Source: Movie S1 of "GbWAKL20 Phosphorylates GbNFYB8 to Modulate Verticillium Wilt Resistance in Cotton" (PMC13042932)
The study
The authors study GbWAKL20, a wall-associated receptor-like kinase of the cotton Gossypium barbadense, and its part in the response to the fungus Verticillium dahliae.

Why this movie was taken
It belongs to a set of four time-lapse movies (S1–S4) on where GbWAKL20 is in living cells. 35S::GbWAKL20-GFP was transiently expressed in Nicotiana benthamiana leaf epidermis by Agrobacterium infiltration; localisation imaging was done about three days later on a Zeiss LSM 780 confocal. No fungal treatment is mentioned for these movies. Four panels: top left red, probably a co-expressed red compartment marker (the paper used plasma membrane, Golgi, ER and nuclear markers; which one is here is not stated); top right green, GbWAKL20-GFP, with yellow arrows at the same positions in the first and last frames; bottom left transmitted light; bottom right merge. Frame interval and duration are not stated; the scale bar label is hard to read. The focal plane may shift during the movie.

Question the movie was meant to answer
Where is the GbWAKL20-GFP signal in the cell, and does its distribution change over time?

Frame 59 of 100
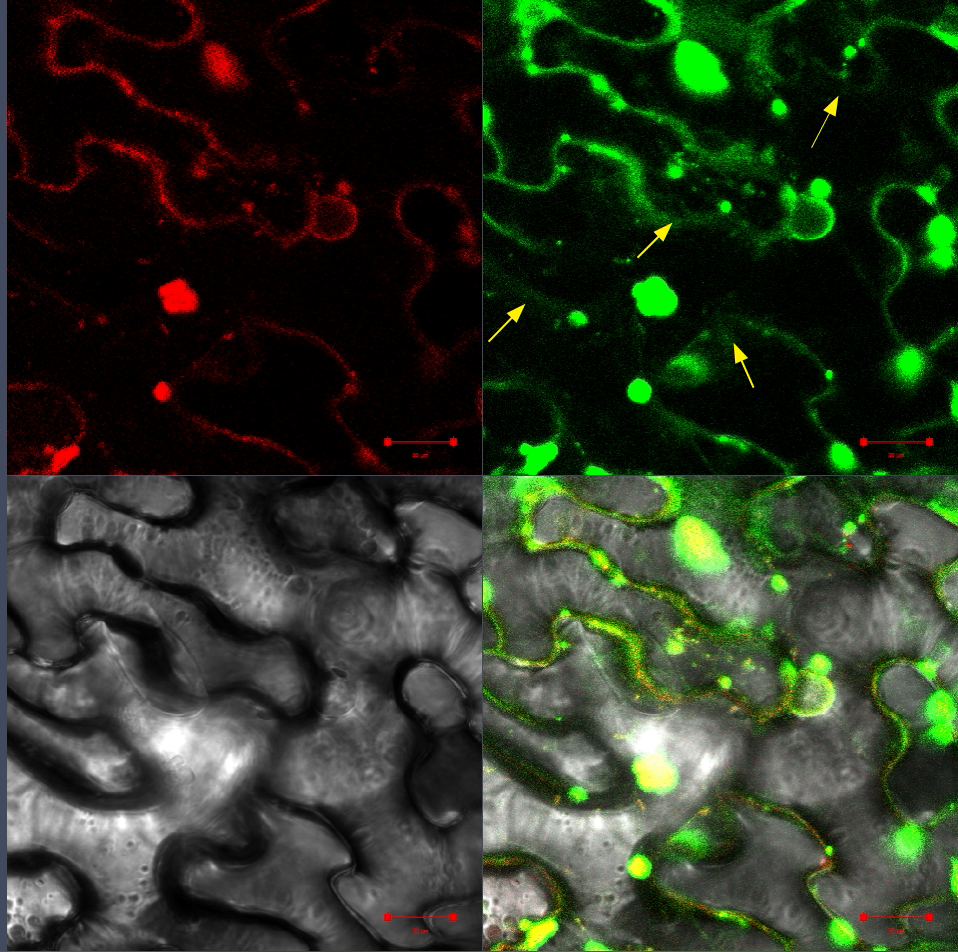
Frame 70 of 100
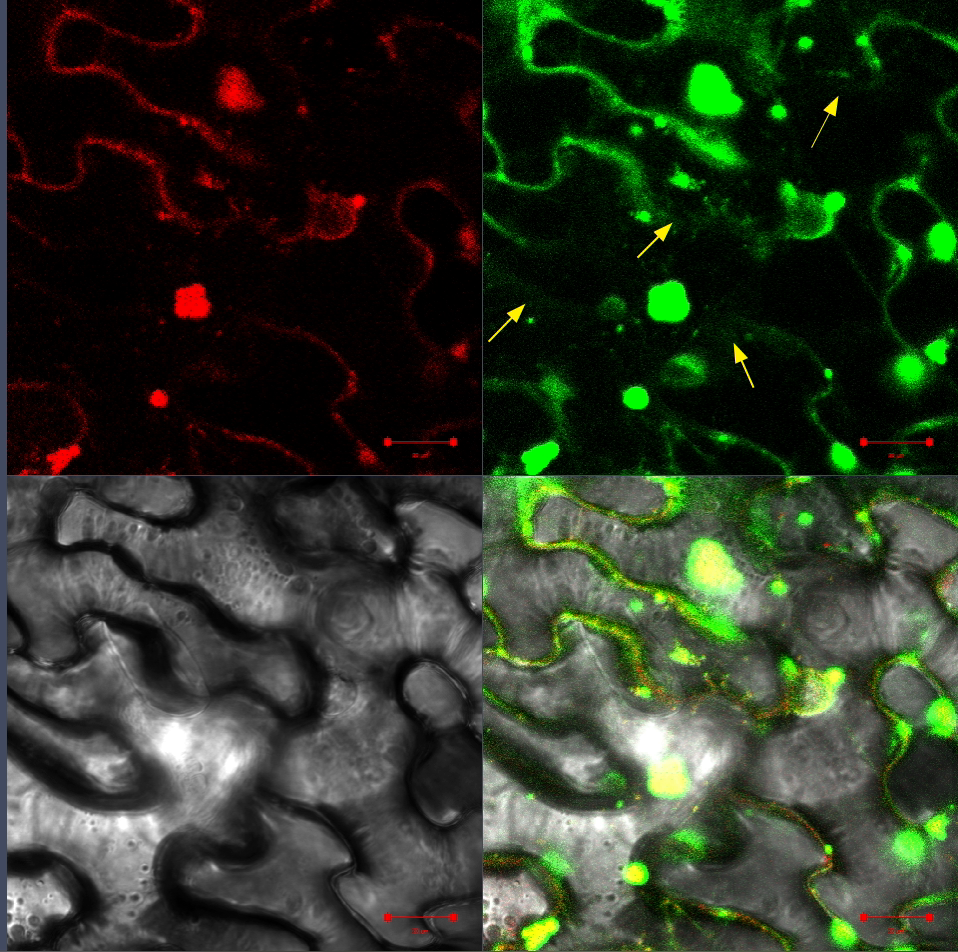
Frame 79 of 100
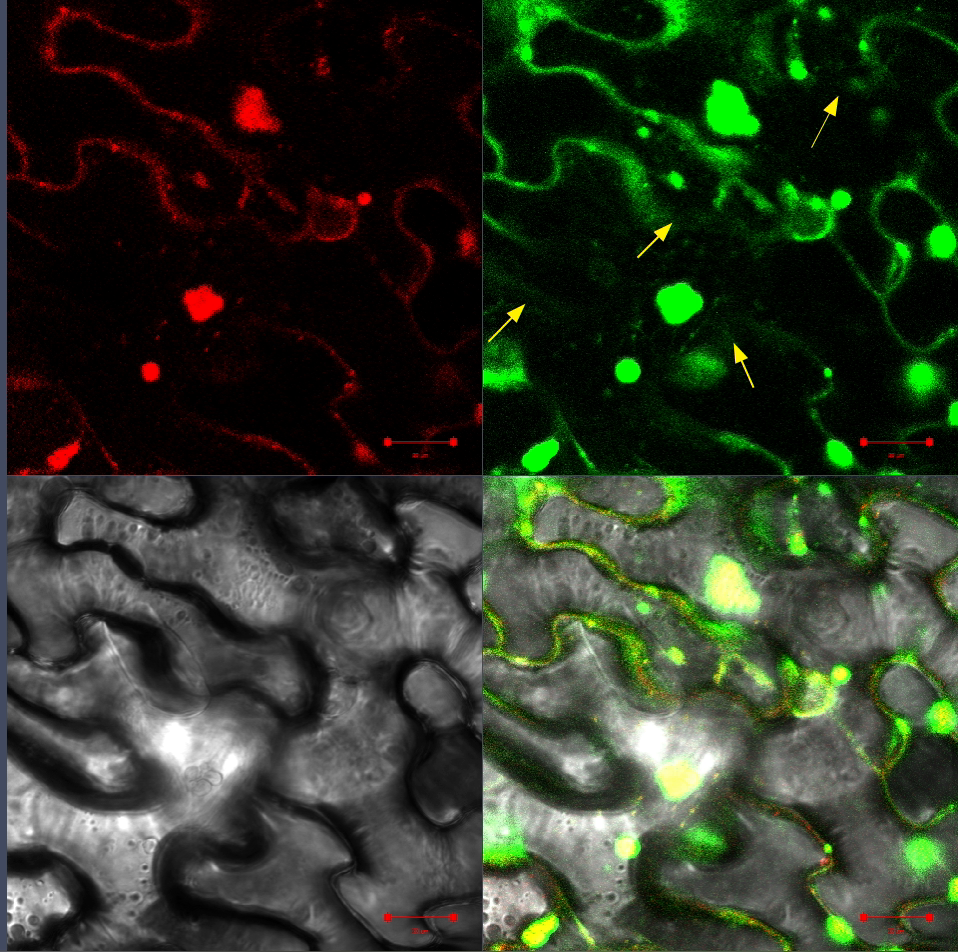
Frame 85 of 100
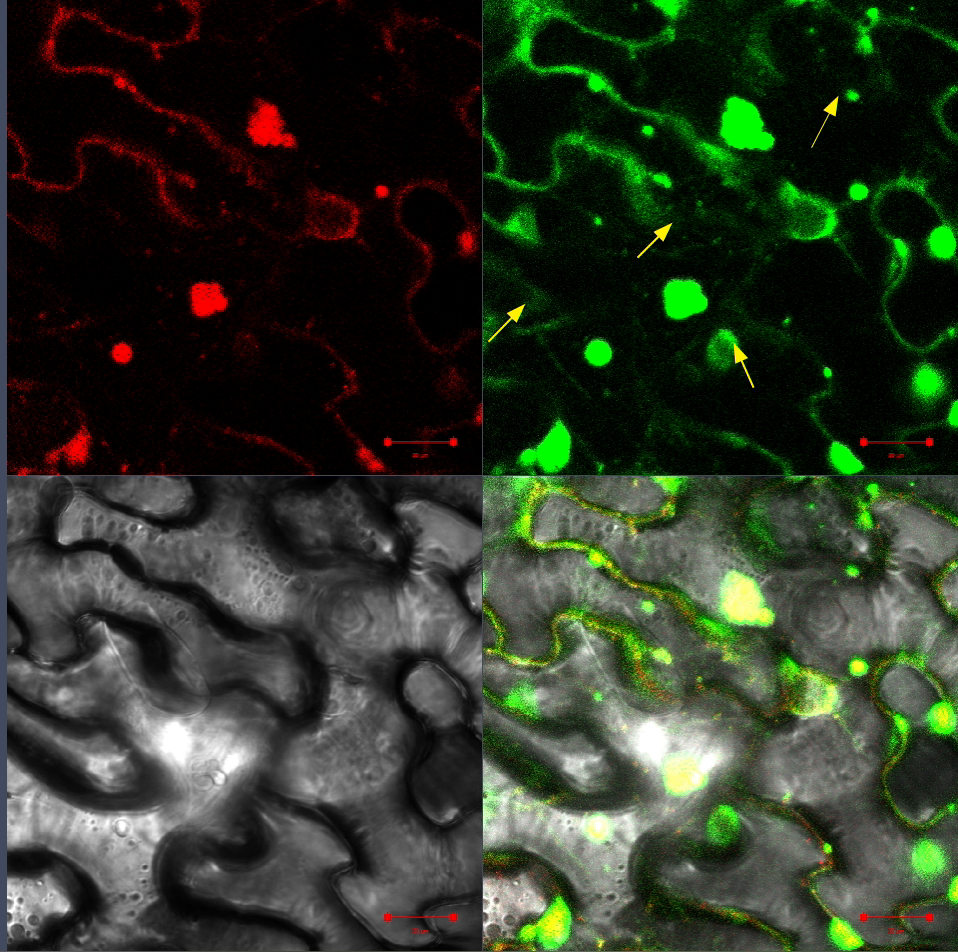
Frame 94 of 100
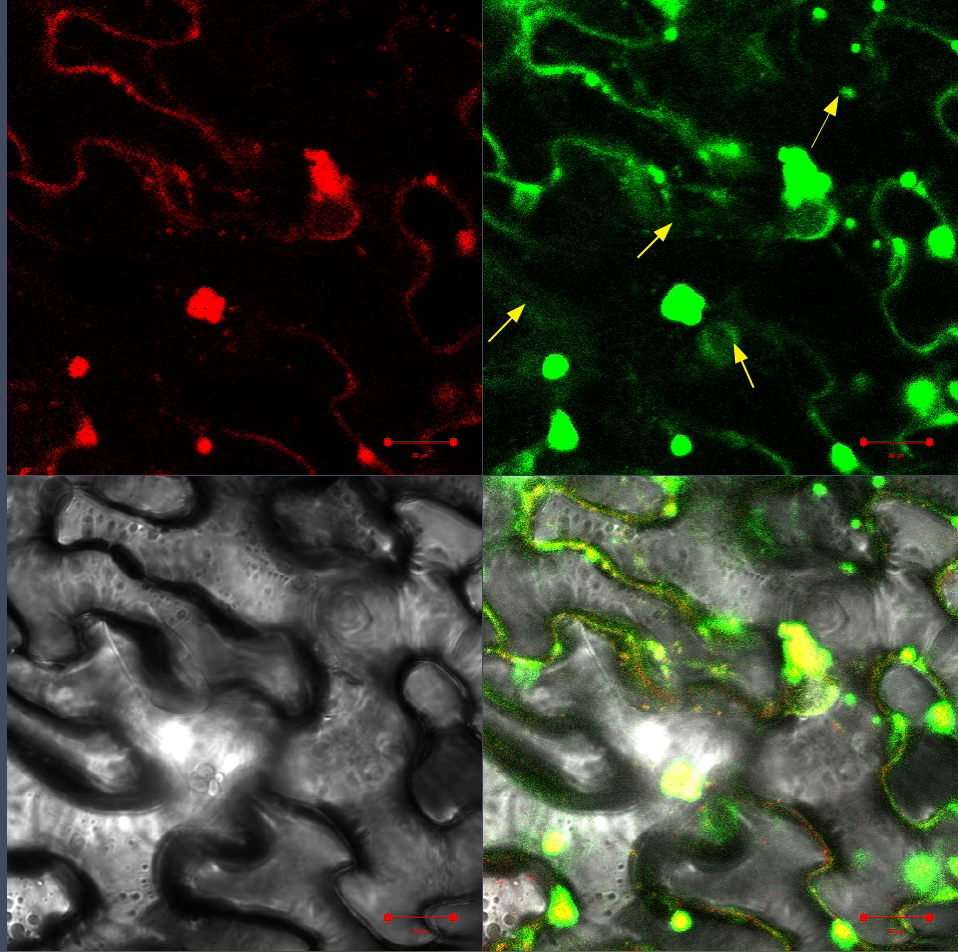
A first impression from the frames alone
A dim, hollow GFP sphere appears briefly. Frames: a faint disc appears at frame 70, drifts slightly and looks like a ring with a darker centre by 75-78, roughly 7 µm across if the bar is 20 µm. It is barely visible by 79. I see no clear marker signal in it. It emerges several micrometres from where the long-pinned body was last seen at 67. Known: plant vacuoles can form spherical membrane folds (bulbs) and transvacuolar pockets. Inference: it could be such a bulb, an enlarged endosomal compartment, or a thin cytoplasmic shell around an organelle. Conversion from the pinned body is possible but not seen. The notes do not mention this structure.

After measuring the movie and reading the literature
Dim sphere is probably a displaced bright body
A faint ball about 8 micrometres wide, seen once in a leaf cell, takes the place of a bright body between two successive images, drifts and fades; it is probably that same body moving out of focus, but the moment of change was not filmed.

What cannot be tested comes first. There is no z-stack, no tonoplast or ER marker in this cell, no unsaturated GFP and no free-GFP movie, so the cause and identity of the sphere stay open. This is one event in one cell.

The disc itself is real. It lies well above background, spans seven distinct images (68-81) and begins one image before the first reader saw it, with a brighter cap. A detector applied alike to all four movies found it as the only lasting disc in S1. It is about 8.2-8.7 um wide if the bar is 20 um. It is hardly hollow: a rim is detectable at 74 and 76 with one centring method, but only 1 of 5 detections passes with another. Red signal is slight, above most but not all random dark patches, so whether the marker is present is undecided. The movie matches Fig. 2d, lower row, making that marker probably the Golgi protein GmMan1.

Its history suggests a plain origin. The bright body is there up to frame 66; at 68 it is gone and the capped disc lies 6.3 um away. Before this the body widened and its integrated red fell from about 15,000-17,000 to 8,500, unevenly, while the rosette and wall were steady. I infer, at about 65%, that it is the same body displaced out of the optical section. Against this, the jump is the largest step and unsampled, the body had wandered about as far before, a rim is not expected of a defocused solid body, and no other disc track in any movie clearly repeats the exchange.

Dim mottled discs are not rare: S4 gives nine tracks at about seven positions, one similar in form and lasting over half the file; S2 gives one smaller body that dims in place; S3 gives none. None has the rim.

The paper describes Golgi-derived vesicle traffic but not these spheres. Round GbWAKL20-GFP globules appear in Figs 2, 6b and S5, and not obviously with free GFP or GbNFYB8-GFP, a still-image comparison only. Mobile vacuolar bulbs of 1-10 um, including in tobacco leaf expressing GFP fusions, are well known, as are ER protein bodies. What remains new is only a probable further case, with an unproven identity. A fast z-stack with unsaturated GFP and tonoplast and ER markers would decide it.

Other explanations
History: (a) a separate sphere enters focus as the body leaves, about 25%: for, unsampled largest jump and different look; against, one-for-one exchange within one interval and no other disc track in S1. (b) The body truly swells or unpacks, about 10%: for, widening with falling red while clipped green holds; against, defocus predicts similar dimming, and clipping hides green changes.
Identity (separate scale): (c) cytoplasm shell on a plastid or other organelle, about 20%: for, size, mottling and cap; against, filled centre; transmitted light shows nothing but a dark shadow covers the spot. (d) Enlarged endosome, about 5%: far larger than ordinary plant endosomes (established knowledge), no marker. (e) Unknown, about 15%.
Noise, duplicated frames, bleaching and stage drift are rejected.

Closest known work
Nearest: PMC4411111 (opened): vacuolar bulbs, 1-10 um, highly dynamic, seen with GFP fusions transiently expressed in tobacco leaf, and possibly promoted by GFP dimerisation. Same: size, mobility, system. Differs: proven tonoplast proteins and bulbs usually brighter than tonoplast; here no tonoplast marker. PMC3438137 (opened): DMP1-eGFP bulbs and ER remodelling in N. benthamiana epidermis; same host and expression, different protein, location proven. PMC1190192 (opened): 5-10 um mobile spheres attached to the tonoplast in PEG-treated tobacco cells. PMC5425386 (opened): ER protein bodies, very bright and actin-dependent; fits the bright body better than the disc. What is left as new: only that GbWAKL20-GFP labels one such dim body whose identity is unproven. No paper showing this for a wall-associated kinase was found, a title and abstract search only.

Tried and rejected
Drift and duplicates, bleaching and global focus loss: do not explain the disc. Hollow shell: weakened, since two centring methods disagree. Marker absence and, equally, my first strong claim of marker presence: both rejected in favour of undecided. Earlier call of an intermittent ring in S4: withdrawn, mean rim/centre is 0.80 with none above 1.1. Pre-release creep as strong evidence: withdrawn, because earlier wander is similar. Green/red ratio as marker loss: not used, green clipped and red near floor. S4 red is striped and unusable, although it reads higher inside the disc than around it. The first tracking script crashed and was repaired.

